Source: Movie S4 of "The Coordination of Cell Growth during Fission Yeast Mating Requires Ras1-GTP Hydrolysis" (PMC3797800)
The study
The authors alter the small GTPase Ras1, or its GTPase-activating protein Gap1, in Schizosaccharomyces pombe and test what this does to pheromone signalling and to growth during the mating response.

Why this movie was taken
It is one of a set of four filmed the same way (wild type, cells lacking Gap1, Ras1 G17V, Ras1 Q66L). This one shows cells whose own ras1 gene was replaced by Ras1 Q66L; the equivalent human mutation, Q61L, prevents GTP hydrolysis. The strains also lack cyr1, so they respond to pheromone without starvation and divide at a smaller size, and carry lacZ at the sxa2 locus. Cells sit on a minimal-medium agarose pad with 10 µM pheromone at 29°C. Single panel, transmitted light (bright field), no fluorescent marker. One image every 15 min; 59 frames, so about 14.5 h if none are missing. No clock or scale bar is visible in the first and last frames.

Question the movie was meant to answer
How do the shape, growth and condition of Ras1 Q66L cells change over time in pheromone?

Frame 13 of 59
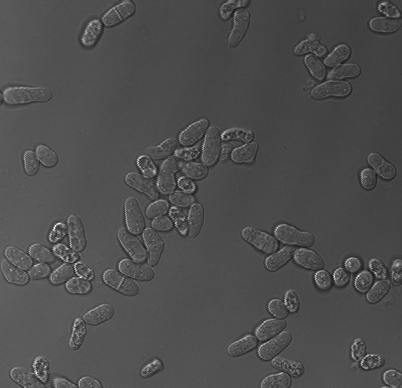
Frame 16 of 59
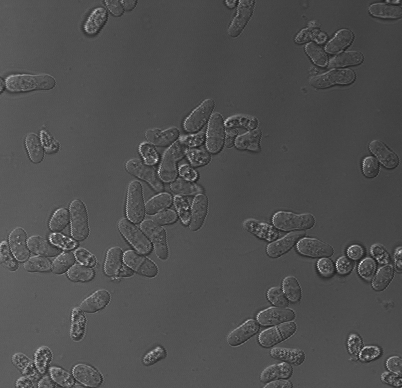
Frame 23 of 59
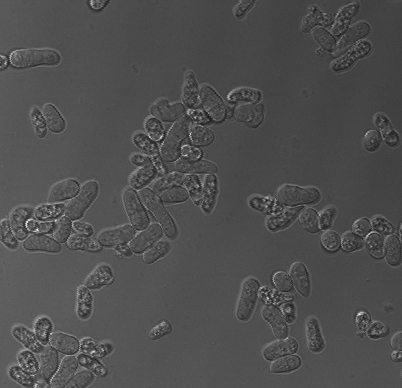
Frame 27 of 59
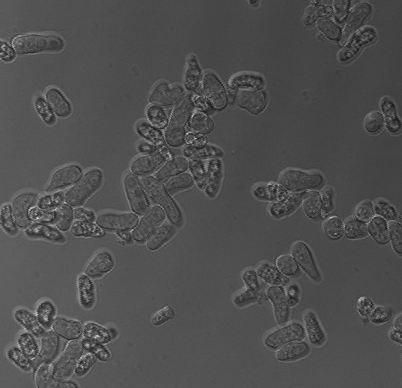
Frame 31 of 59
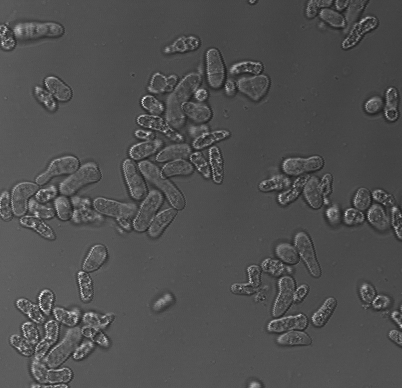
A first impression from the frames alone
Sudden cell collapse is reversible, and collapsed cells later resume polarized growth. Seen: cells turn coarse and shrink within one 15 min step, refill in one to a few steps, and some later lengthen or form projections (tapered cell collapsed near frame 13, pear-shaped cell at 19, left-hand cell at 16). Later growth rules out passive refilling of a corpse in these cells. Established: yeast walls hold high turgor, and membrane damage can be resealed. Inference: many 'lysed' cells may have had a transient membrane or wall breach, or an osmotic water loss, that was repaired. An endpoint count would miss this state, and texture alone would overcount deaths.

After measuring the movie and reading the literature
Some shrunken yeast cells refill and grow again
In one movie of fission yeast with overactive Ras in mating pheromone, five followed cells suddenly shrank or turned coarse as if dead and then recovered within about 15 minutes to 2 hours, and two of the five were followed into clear new tip growth.

What could not be tested comes first: there is no film without pheromone, no dye or ion reporter, and no bright field beside the fluorescent movie. The cause and mechanism are therefore open. What can be seen is that collapse is not always the end.

In the Ras1 Q66L movie I followed seven collapses that reversed, in five cells. Cell A is smooth at frame 12, coarse at 13 and smooth at 14 (texture 8.1, 19.6, 9.3), then grows into a long projection. Its sister collapses at frames 15 and 20 and refills both times. A pear-shaped cell collapses at frame 10 (area 669 to 539 px by frame 11, back to 653) and at 19 (776 to 676 px), refills, and starts a new tip near frame 44. The left-hand cell collapses at 16 and recovers, while its touching sister collapses at 19 and stays coarse through 40. A cell in the left arm collapses at 23 and recovers; the necked rod named by the first reader does not collapse in the frames checked. New tip growth was followed in two of the five cells. The other three only look larger by eye.

Different timing in touching sisters, and corpses that never refill, speak against focus, drying and passive swelling. Texture alone is not enough: it also rises without collapse at some focus changes.

Elsewhere, one G17V cell collapses and recovers at frames 29-30 but collapses for good from 37, so recovery is not rescue. One gap1-null event is only possible, because focus changed in the same frame. The few wild-type cells show none, a weak control.

In the Q66L CRIB-GFP movie, two cells show three transient events. Most fluorescence is back within 10-20 min and a polar patch returns, whereas two lysing cells lose it at once and for good. This argues against wholesale leakage. It is not clean: sums rise 16% in one event and dip 18% and 53% in the others, final values are about 10% lower, which bleaching may or may not explain, and the measured area change is small. A brief breach remains a serious rival.

In the parts opened, the source paper calls coarse cells lysed and does not mention recovery; its death counts use a dye and stand. Fig 9 was not opened. Temporary 'deflation' is already reported in pkd2 mutants, so this is a new setting for a known kind of event.

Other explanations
1) Brief membrane or wall breach, then resealing (first reader): about 30%. For: faint smudge beside the cell collapsing at frame 16, bright spot at the edge at S8 frame 29, temporary dimming at S8 frame 34. Against: most fluorescence is back within 10-20 min, too fast for resynthesis (inference). A small breach is hard to tell from the leading explanation.

2) Focus or rotation: <5% for the main-movie events; neighbours in the same frame stay smooth and the pear outline shrinks. It does affect texture values at frames 31-34 and 41, is a real concern for the S2 event, and may contribute to S8 dimming.

3) Wrong cell followed: <3% for A, pear and left-hand cells (every frame); higher in the crowded arm.

4) Passive swelling of corpses: <3% for the 2 cells with new tips; not excluded by growth for the other 3, although the two dead sisters never became smooth.

5) Osmotic shock or pad drying: <5%; touching sisters collapse at different times (13 versus 15 and 20).

6) Light damage as a contributing cause: about 10%, untested; there is no film without pheromone.

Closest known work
NEAREST OPENED: PMC11277609 (passages). pkd2-81KD and pkd2-81KD myo2-E1 fission yeast contain a small fraction of 'deflated' cells 'which shrank temporarily even in the rich YE medium'; the double mutant has 11% lysed cells. Same: temporary shrinkage of S. pombe beside lysis. Different: channel mutant, no pheromone or Ras. LEFT AS NEW: the Ras1 Q66L pheromone setting, repeated collapse of one cell (pear, B), and later tip growth in 2 followed cells.

PMC12028594 (passages): review; Pkd2 regulates turgor for size expansion.
PMC13108886 (passages): ras1.G17V prolongs Cdc42 activity in mating; no reversible collapse in the passages returned.
PMC6791849 (abstract): resealing of budding yeast after electric pulses.
PMC3892166 (abstract): turgor-driven protrusions in a wall mutant.
PMC12363806, PMC8703914 (abstracts): budding yeast wall integrity in mating; lysis and death.
The original pkd2 deflation papers were not found by the searches and not read.

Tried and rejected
Automatic segmentation of touching pairs (left-hand and tapered cells) merged neighbours and was discarded. The first S8 segmentation followed the wrong cells and was discarded. Marker-based S8 segmentation is used only for the two event cells; its neighbour outlines merge and are no control. The necked-rod example was not confirmed. The S2 event is downgraded to possible because frame 22 is also a focus change. No census of reversible versus permanent collapse, and no texture measurement in wild type or in S2 and S3, was made.

